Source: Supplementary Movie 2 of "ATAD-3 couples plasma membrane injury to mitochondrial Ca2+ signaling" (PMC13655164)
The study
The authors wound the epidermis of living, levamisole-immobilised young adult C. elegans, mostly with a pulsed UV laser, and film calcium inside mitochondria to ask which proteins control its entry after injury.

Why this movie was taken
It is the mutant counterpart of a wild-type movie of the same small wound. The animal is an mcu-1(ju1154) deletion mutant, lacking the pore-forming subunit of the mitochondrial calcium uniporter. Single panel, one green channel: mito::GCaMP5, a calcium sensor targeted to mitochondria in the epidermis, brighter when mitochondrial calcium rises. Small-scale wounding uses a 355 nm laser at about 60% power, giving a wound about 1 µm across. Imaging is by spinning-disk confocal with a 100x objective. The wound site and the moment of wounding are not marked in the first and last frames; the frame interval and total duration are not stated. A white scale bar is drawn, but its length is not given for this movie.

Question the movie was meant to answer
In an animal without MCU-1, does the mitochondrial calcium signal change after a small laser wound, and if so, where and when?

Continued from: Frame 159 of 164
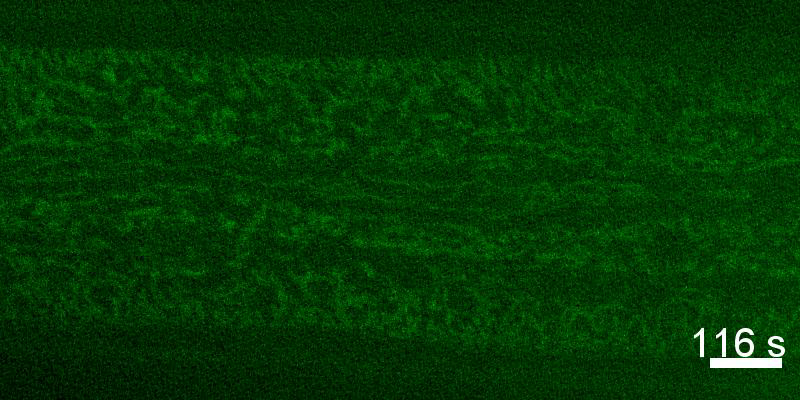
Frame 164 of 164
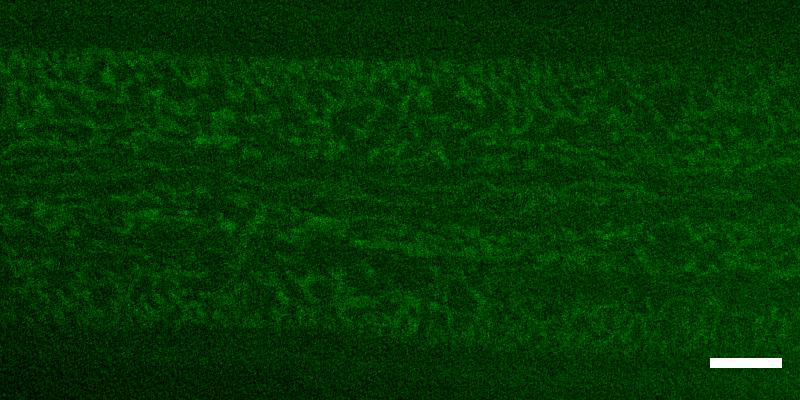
The epidermal mitochondria end the movie at rest, with no new mito::GCaMP5 focus, front or sustained rise from 116 to 120 s or in the final, unclocked frame. The tissue is nearly still, the mitochondrion that responded early stays silent, and the looped threads near one body edge vary in clarity from frame to frame without growing or multiplying, which favours noise and small focus changes over progressive curling or swelling.

Over two minutes, then, this mcu-1 mutant showed one matrix response: a rise within about a second in a single mitochondrion or tight cluster, probably at the wound, that was gone by 14 s. Its neighbours never joined in, although the early haze suggests they met raised cytosolic calcium for several seconds. In the wild-type movie of the same wound, mitochondria out to about one scale-bar length brighten within two seconds and are still bright at 120 s, so both the patch and its persistence depend on MCU-1, as far as one animal of each kind can show. The exception probably reflects direct laser damage or a minor uptake route. A minor route is plausible, because mcu-1 mutants given a large wound in another movie of this paper do fill their mitochondria.

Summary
The worm's lateral epidermis is mostly hyp7, a syncytium with one shared cytoplasm full of mitochondria. In earlier work, wounding raised cytosolic calcium and MCU-1 passed it into the matrix, where the resulting superoxide helped actin close the wound. This animal lacks the uniporter pore. mito::GCaMP5 was low and even before the clock started. A single rod, probably one mitochondrion or a tight cluster lying along a thread already present, began to brighten at 0.2 s. It was bright from end to end by 1.0 s, stayed near its peak until about 1.6 s, then dimmed slowly while its two beads drew together, and had gone by 14 s, leaving a baseline thread in its place. This fits brief calcium entry followed by export or buffering. A diffuse haze, probably cytosolic calcium, spread outward around the rod, peaked at 1.0–1.6 s and was nearly gone by 8 s. Neighbouring mitochondria stayed at baseline to 120 s, with no matrix front, second focus or visible fragmentation. The network slid along the body axis from about 1.6 s and mostly returned by 17 s, and the body bent most at 91–97 s. A patch of haze at the far body edge at 67–91 s is unexplained; a lift at 99 s was optical.

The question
Without MCU-1 the signal does change, but only in one rod between the midline and one body edge, probably at the wound. It rises in frames 4–8 (0.2–1.0 s), stays near its peak to about frame 11 (1.6 s) and decays to frame 56 (13 s), with nothing left by frame 57 (14 s). Threads around it, inside the haze, gain no signal. In the wild-type movie of the same wound (Supplementary Movie 1), mitochondria within about one scale-bar length of the wound brighten several-fold by 2 s and stay bright to 120 s, while distant ones stay dark there too. The comparison therefore shows that MCU-1 loss removes the local, lasting uptake. Cytosolic calcium probably did rise, because a similar haze spreads in both animals. The limits are an unmarked wound, a rod that may be directly damaged, no dedicated cytosolic sensor, and one animal of each kind.

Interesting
1. The rod's two ends behaved differently: the end nearer the midline brightened first, and the bead nearer the body edge faded last. They could be two mitochondria, or one matrix with slow internal spread. I am fairly sure of the order, unsure of the cause. The rod could be a small case of the MCU-1-independent uptake seen after a large wound in the same mutant (Supplementary Movie 4), where mitochondria fill across the field within about 5 s. A calcium-insensitive matrix marker plus a membrane-voltage dye, imaged over a range of wound sizes, would separate a real uptake route from membrane rupture.

2. The haze around the rod reached more distant cytoplasm later: it peaked at about 1.0 s close by and about 1.6 s at two-thirds of a scale-bar length. That delay argues for a diffusing cytosolic signal rather than blur from the rod. My confidence is moderate. A red cytosolic calcium sensor imaged alongside mito::GCaMP5 would test it, and would show how far wound calcium reaches in wild type and mutant.

3. The far-edge haze appeared at 67–68 s, just before the body began to move at that end. It might be light from deeper tissue or a calcium rise linked to muscle activity; my confidence is low. Imaging muscle calcium in a second colour in more immobilised animals would show whether such hazes precede movement.

